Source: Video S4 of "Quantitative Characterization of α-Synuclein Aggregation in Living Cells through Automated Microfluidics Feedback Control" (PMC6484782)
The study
The authors use budding yeast (Saccharomyces cerevisiae) making human α-synuclein, a Parkinson's disease protein, fused to GFP. Galactose (GAL) turns its promoter on; glucose (GLC) represses it. A computer measures fluorescence and switches the medium to steer the protein level.

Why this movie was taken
One randomly chosen cell of the disease-mutant A53T strain is controlled, with targets of 6, 10 and 14 normalized units (n.u.) for 500 min each, then glucose only for 500 min. Right: phase contrast (top) and α-synuclein-A53T-GFP (bottom), with a small orange mark on the controlled cell. Left: its GFP level (orange; normalized to mCherry, not shown), targets (white), a fixed level of 7.4 n.u. from the authors' earlier experiments (red), and the medium supplied (below). Grey vertical lines probably mark cell-cycle events (not labelled). Images every 5 min, 40× objective; printed clock -10 to 2000 min. No scale bar; GFP display contrast may be rescaled between frames.

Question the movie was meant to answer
How do the amount and distribution of α-synuclein-GFP and the division of the controlled cell change, if at all, as the target and medium change?

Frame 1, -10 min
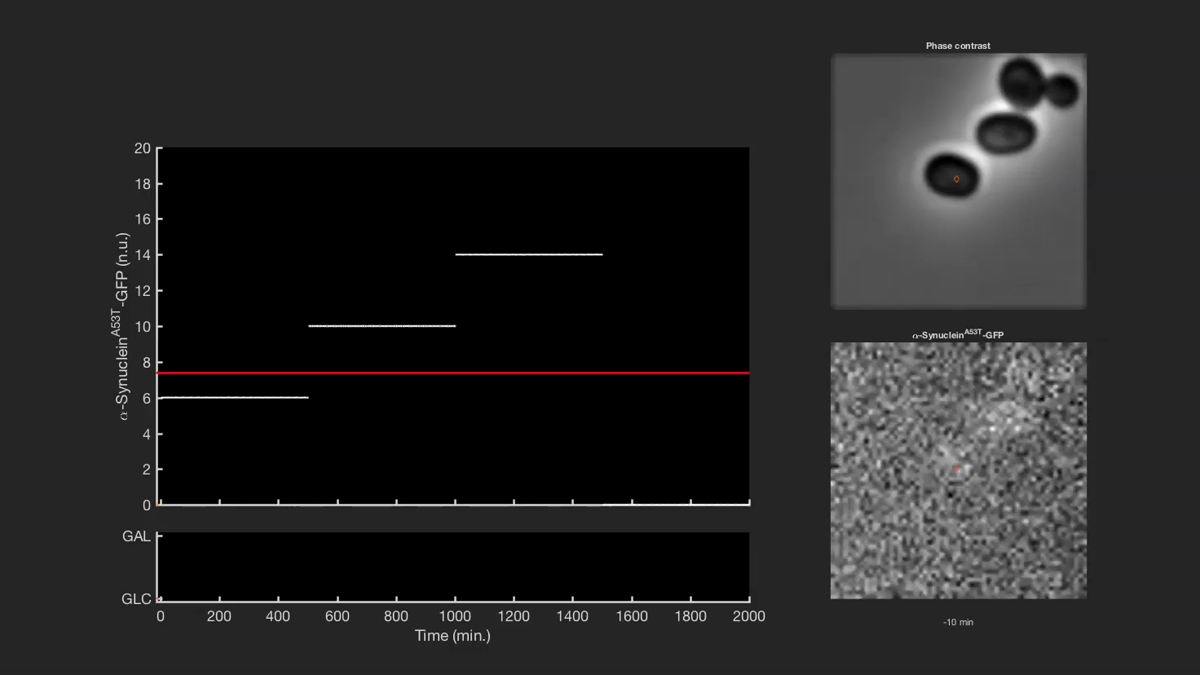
Each budding yeast cell here can make human α-synuclein-A53T-GFP from a galactose-driven promoter. In yeast generally, galactose relieves Gal80's inhibition of the activator Gal4, while glucose represses GAL genes, partly through Mig1. The protein level therefore reflects synthesis set by the medium against loss by degradation and by dilution as cells grow and bud, so switching sugars can steer it, with a lag for transcription, translation and GFP maturation. In other yeast work, α-synuclein binds membrane lipids, collects at the plasma membrane, and forms cytoplasmic foci at higher doses; A53T is a familial Parkinson's mutation that speeds fibril formation in vitro. The targets of 6, 10 and 14 n.u. bracket the fixed 7.4 n.u. level, which is probably an inclusion threshold. The glucose-only phase then asks whether any accumulated protein or foci clear.

For now the promoter appears essentially off. The controlled cell shows only a faint haze barely above camera noise, as does its neighbour, which could be autofluorescence or slight leaky expression; neither a membrane rim nor a focus can be resolved. The controlled cell is a smooth oval without a visible bud, while a more distant cell has a smaller one attached, probably its bud, suggesting the population is proliferating. No control history has been plotted yet.

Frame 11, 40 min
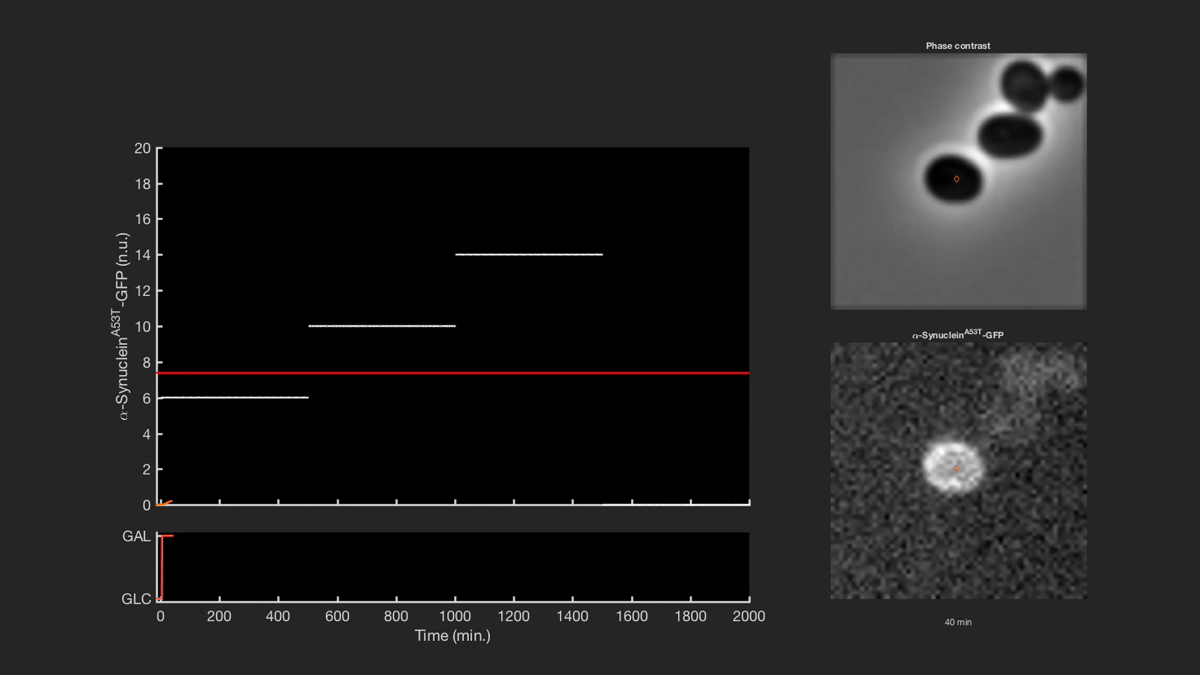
The controlled cell has switched on its GAL promoter and is making α-synuclein-A53T-GFP. The controller, finding it far below 6 n.u., moved to galactose at about 5 min and has stayed there. GFP stands out by about 15 min and keeps strengthening, yet the trace reaches only about 0.2 n.u. by 40 min, so this is the start of accumulation. In other work, yeast leaving long glucose repression take much longer to induce, so this cell's GAL machinery was probably already poised, perhaps by recent galactose growth.

The nearest neighbours stay faint in the same medium, and their apparent dimming is display rescaling. They may be delayed, since GAL induction varies between cells, or may not express the construct.

By 30–40 min the protein looks somewhat stronger around the periphery, consistent with early plasma membrane binding, with no distinct focus. The cell has swelled slightly, probably by growth, but no bud is visible.

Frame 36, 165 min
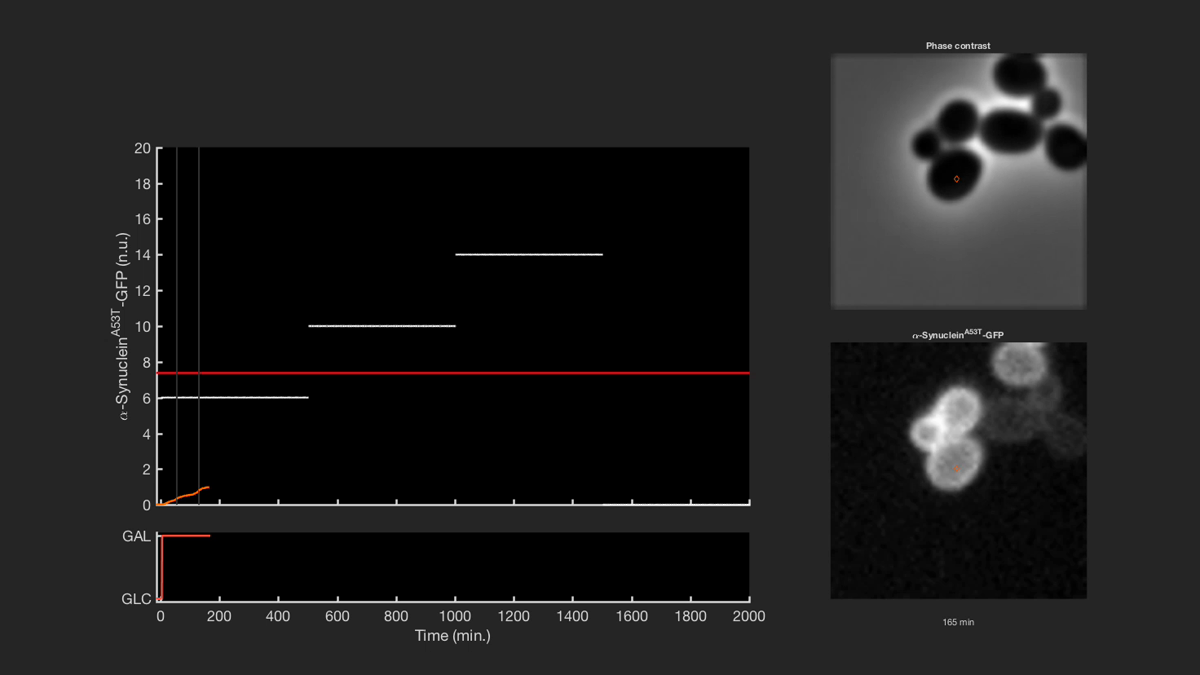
The controlled cell keeps dividing while α-synuclein-A53T accumulates, so this dose is not visibly toxic. A bud emerges by about 60 min and has grown to about half the mother's projected area by 125 min. A second appears by 145 min beside the first daughter, fitting the axial budding of haploid yeast if it belongs to the mother. The vertical lines near 55 and 130 min thus probably mark bud emergence, about 75 min apart.

The trace reaches only about 1 n.u. despite continuous galactose, probably because synthesis is still ramping up while growth exports protein into buds. Both buds fluoresce, and mother and daughter have clear rims, strengthening the case for plasma membrane binding. Brightness where cells touch is probably overlapping membranes; no cytoplasmic focus is distinct.

The farther neighbour is now clearly expressing with a rim, so it was merely delayed. The adjacent neighbour stays dim while budding, so poor growth does not explain its silence; it may lack a functional construct.

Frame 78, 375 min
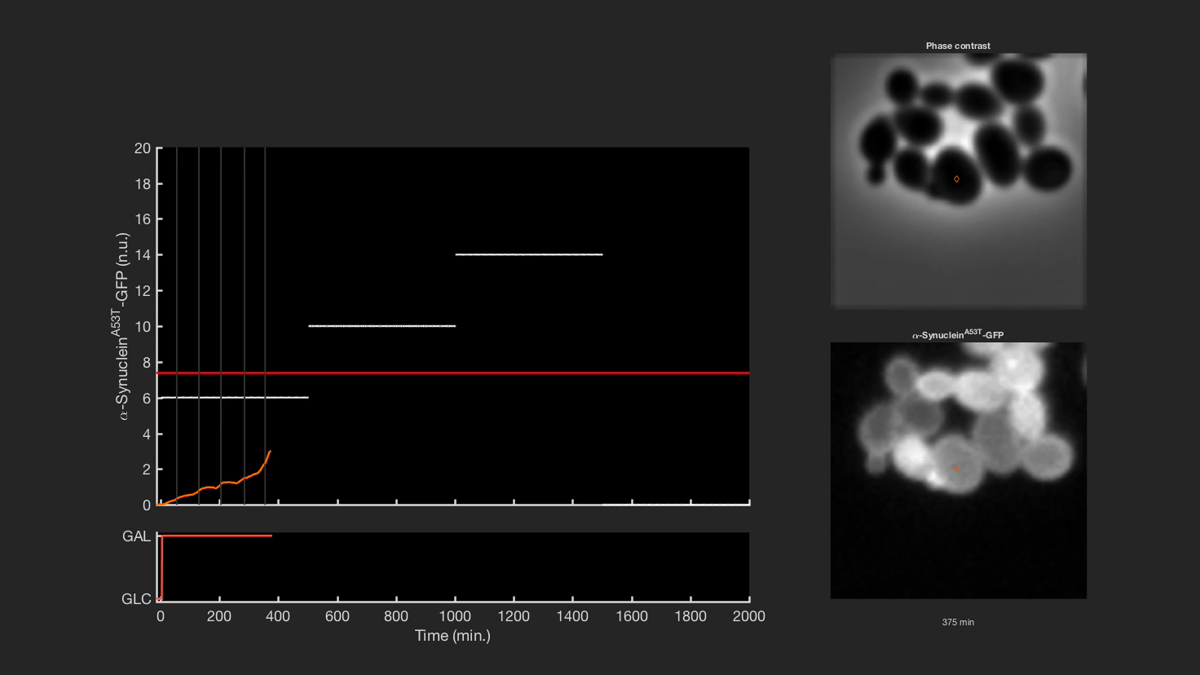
The controlled cell's α-synuclein-A53T synthesis is now outpacing dilution. The level stays near 1–1.3 n.u. until about 270 min, when production roughly matches loss through growth, then climbs to about 3 n.u., steepest after 340 min. Galactose never changed, so the cell probably raised its own output, perhaps through GAL positive feedback. Spill-over from a small adjacent cell, probably its latest daughter, could add to the last part of the jump. That cell lights up within 5–10 min around 360 min, just after the group rearranges and some cells leave. This is too fast for protein synthesis, so a shift in focus or a bright cell overlapping it is more likely.

Division continues: new buds are seen by about 230, 300 and 375 min, after lines near 205, 285 and 355 min. That supports the lines as bud emergence, and a steady 70–80 min rhythm argues against a visible division cost at this dose.

The controlled cell's interior is brighter and its rim less distinct, suggesting more cytosolic protein, though blur could contribute. Bright patches in the adjacent cell and at the contact are therefore probably overlap rather than early foci.

The adjacent elongated neighbour now fluoresces with a rim, so it induced late; my suggestion that it lacked the construct was wrong.

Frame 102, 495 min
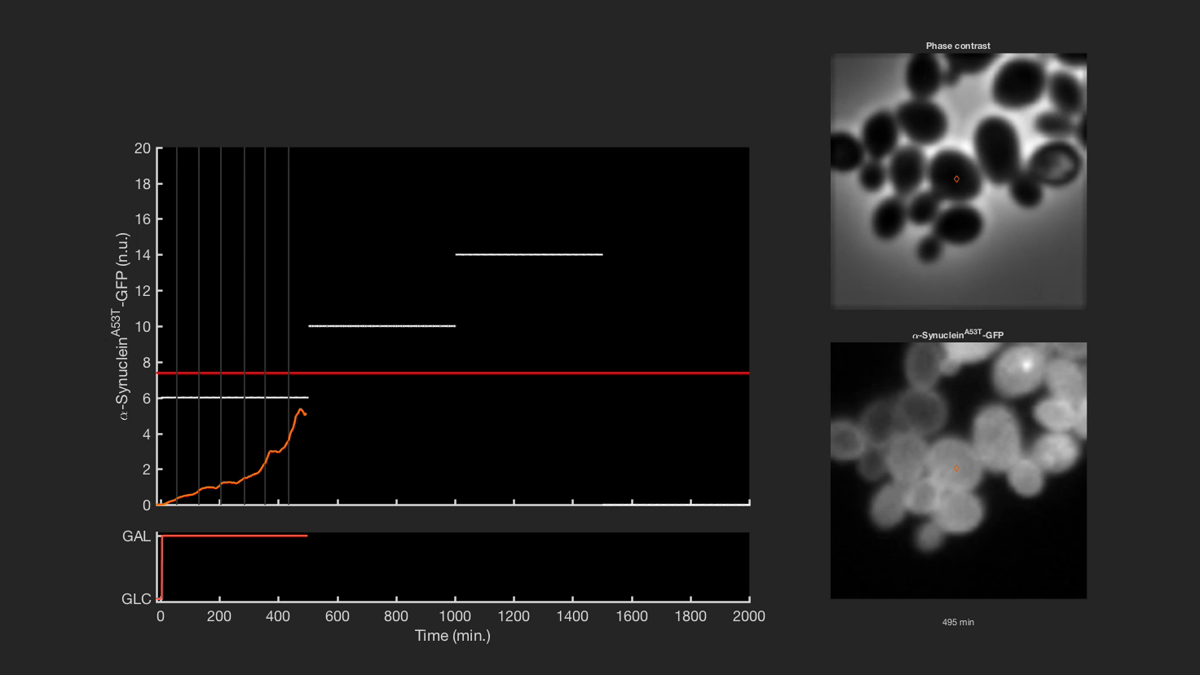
The controlled cell accumulates α-synuclein-A53T in a surge. Its level holds near 3 n.u. until about 415 min, even though the bright daughter beside it has dimmed, so spill-over did not create the earlier gain. It then climbs to about 5.4 by 475 min before dipping to about 5.1. Galactose is unbroken, so the cell nearly reaches 6 n.u. only as this phase ends. Stronger GAL output probably drives the climb, while export into buds opposes it. The dip follows a bright patch fading at the new bud, so overlapping signal may inflate the peak.

The bud seen at 375 min has grown large by 435 min, and another appears by 455 min, after the 435 min line. This keeps the roughly 80 min rhythm, so division is not visibly slowed.

The controlled cell still lacks a lasting focus. A brighter, farther neighbour keeps a compact spot, probably an inclusion. Another large neighbour, which carries a spot at its edge around 390–430 min, turns pale-centred and smaller in phase contrast within about 5 min near 460 min, yet stays fluorescent. Such an abrupt collapse suggests membrane failure and death more than gradual vacuole enlargement, though a shape or focus change could contribute.

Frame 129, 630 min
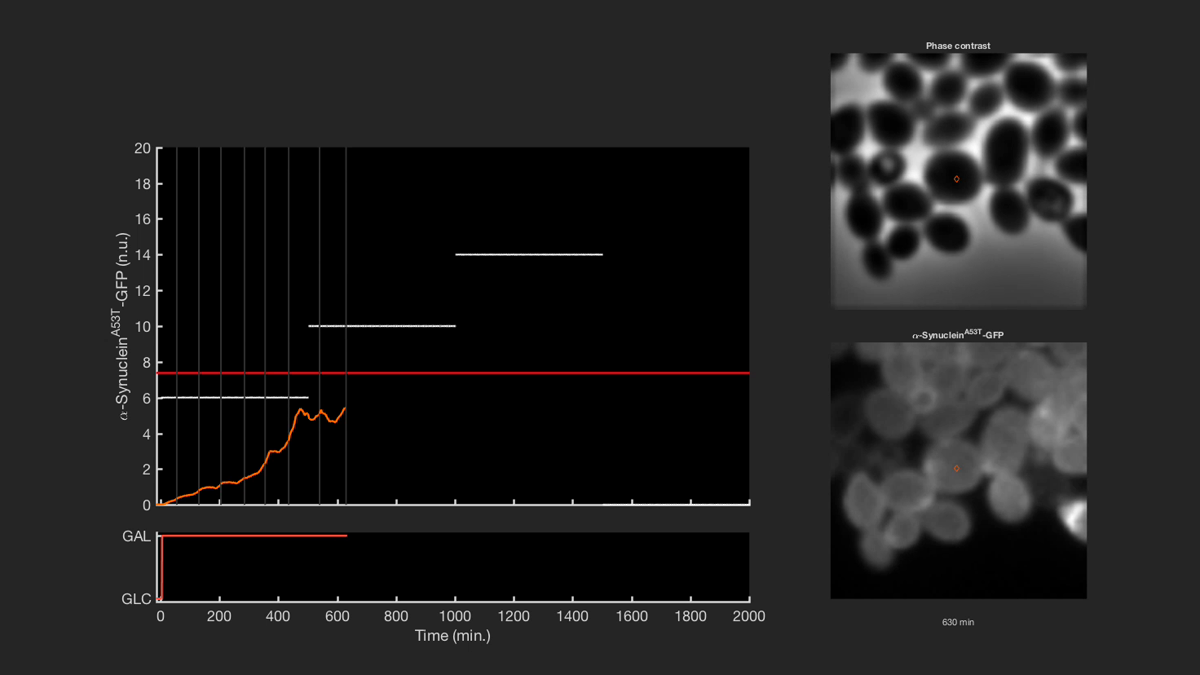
The controlled cell reaches a plateau: in unbroken galactose, α-synuclein-A53T synthesis now only balances loss. The target rose to 10 n.u. at 500 min, but the medium was already fully inducing and the level merely oscillates between about 4.6 and 5.4, still below 7.4 n.u. Its dimmer image is display rescaling to a very bright neighbour.

Vertical lines near 540 and 630 min put recent cycles at about 105 and 90 min, versus 70–80 earlier. A bud visible by 560 min has grown large by 630, so division continues, perhaps slightly slowed by α-synuclein load, age or crowding. A rim shows again around 585–610 min, without a lasting focus.

The pale-centred neighbour loses its GFP progressively from about 510 min, is down by about half near 550 and is hard to tell from background haze by 585. The smaller cell touching the controlled cell, probably its own daughter and seen budding near 465 min, follows: it turns grainy by 515, pale-centred by 525 and faint by 585–600. Both shells persist, so both probably died and leaked protein. Whether α-synuclein killed them is unknown.

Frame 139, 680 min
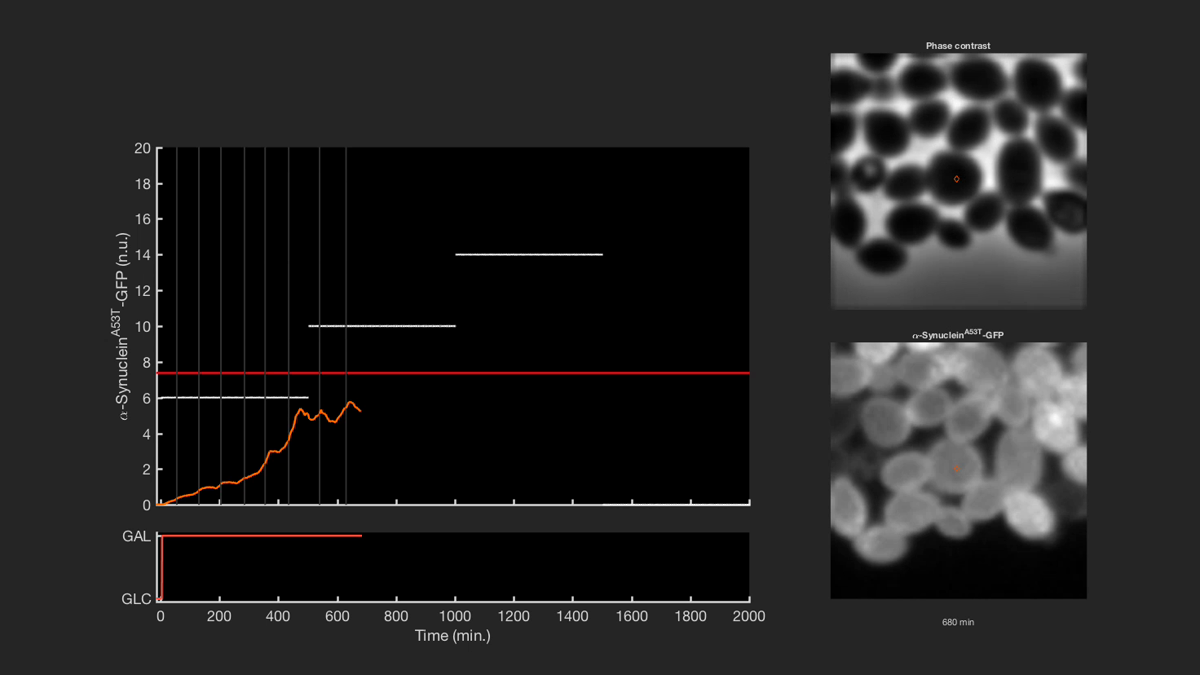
The controlled cell stays on its plateau in unbroken galactose. α-Synuclein-A53T rises to about 5.8 n.u. around 645 min, then falls to about 5.2 by 680 min. A dip with the inducer unchanged again fits growth and export into a bud, though signal from crowded neighbours could contribute. The level remains below both 7.4 and 10 n.u., and the cell shows only a weak rim and no focus. Its brighter image is mostly display rescaling, because the intensely fluorescent edge cell is no longer in view.

Two small, enlarging cells now flank the controlled cell. One may be its bud from the 630 min cycle, but crowding hides the necks. A neighbour below clearly buds by 665 min, so α-synuclein-expressing cells are still dividing; by 680 min that pair also appears gone, probably pushed or washed out of the colony edge.

A farther neighbour holds a bright patch throughout, probably an inclusion, so foci differ between cells in shared medium.

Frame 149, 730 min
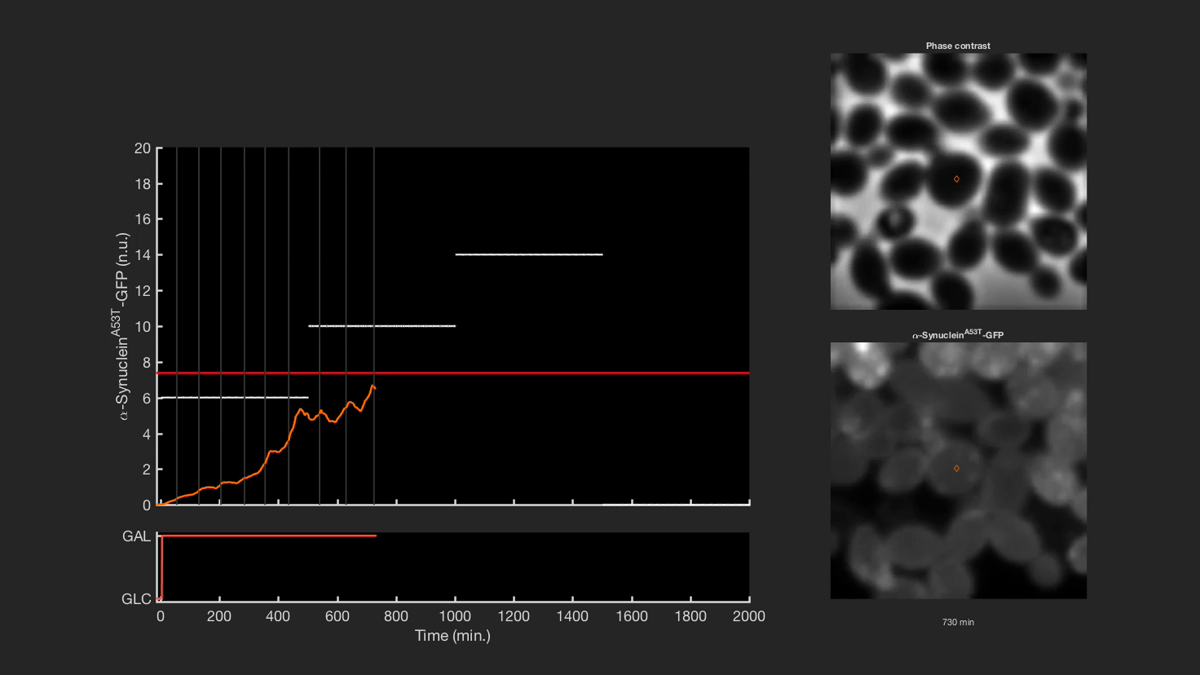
The controlled cell breaks out of its plateau and forms its first small puncta: in unbroken galactose, α-synuclein-A53T climbs from about 5.2 to 6.7 n.u. by about 725 min before easing slightly. It now approaches 7.4 n.u. but remains far below the 10 n.u. target. Synthesis again exceeds loss, perhaps helped by slower dilution, since the new line near 725 min gives a cycle of about 95 min against 70–80 earlier. No new bud is clear yet.

From about 705 min two or three faint puncta lie just inside the controlled cell's rim, on a side bordered by an empty gap, so they belong to this cell and not to a neighbour. In other yeast work, α-synuclein first nucleates small aggregates at the plasma membrane (PMC4496687), so these are probably early inclusions or vesicle clusters, though they are still weak. A separate, brighter spot persists from about 685 to 720 min outside the cell, where crowded neighbours meet. It may be a neighbour's inclusion or overlapping membranes, and could add to the measured rise.

Brighter cells around it contain several puncta, suggesting inclusions or vesicle clusters at higher dose. A fluorescent neighbour nevertheless enlarges a bud, while the small pale-centred shell, displaced by 730 min, shows no recovery.

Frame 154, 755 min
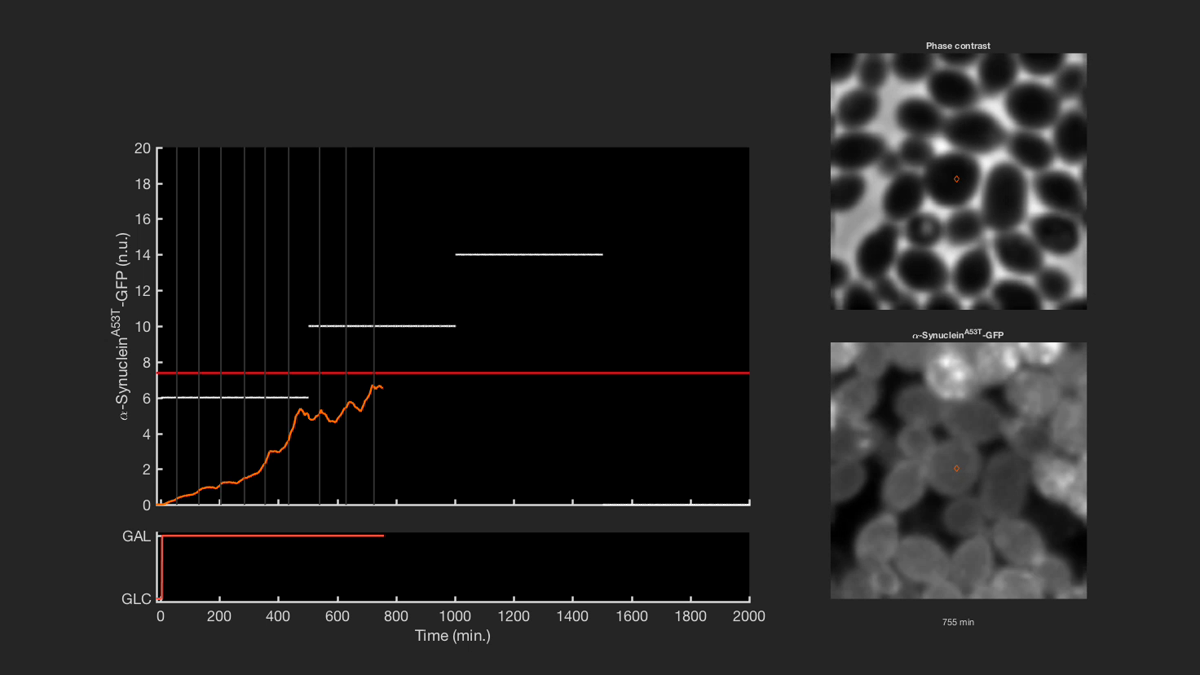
The controlled cell's α-synuclein-A53T settles near 6.5–6.7 n.u. in unbroken galactose, so its climb has stalled just below 7.4 n.u. Synthesis and loss are probably near balance again, as growth directs protein into a new bud. The cell's brighter image is display rescaling as a very bright neighbour leaves view.

A small fluorescent cell appears at the controlled cell's edge by about 740 min and enlarges by 755. It is probably the bud begun near the 725 min line, though crowding hides the neck. A second small cell emerges below, beside the elongated neighbour; its similarly dim GFP suggests it may be that neighbour's bud. Division thus appears to continue.

The controlled cell keeps its faint peripheral puncta until about 745 min, but by 755 it shows diffuse protein, a modest rim and no distinct spot. The first puncta were thus transient, dissolving or leaving the focal plane. A much brighter neighbour keeps several puncta as it moves through the colony, making these more likely genuine inclusions or vesicle clusters than chance overlap. The pale-centred shell still shows no recovery.

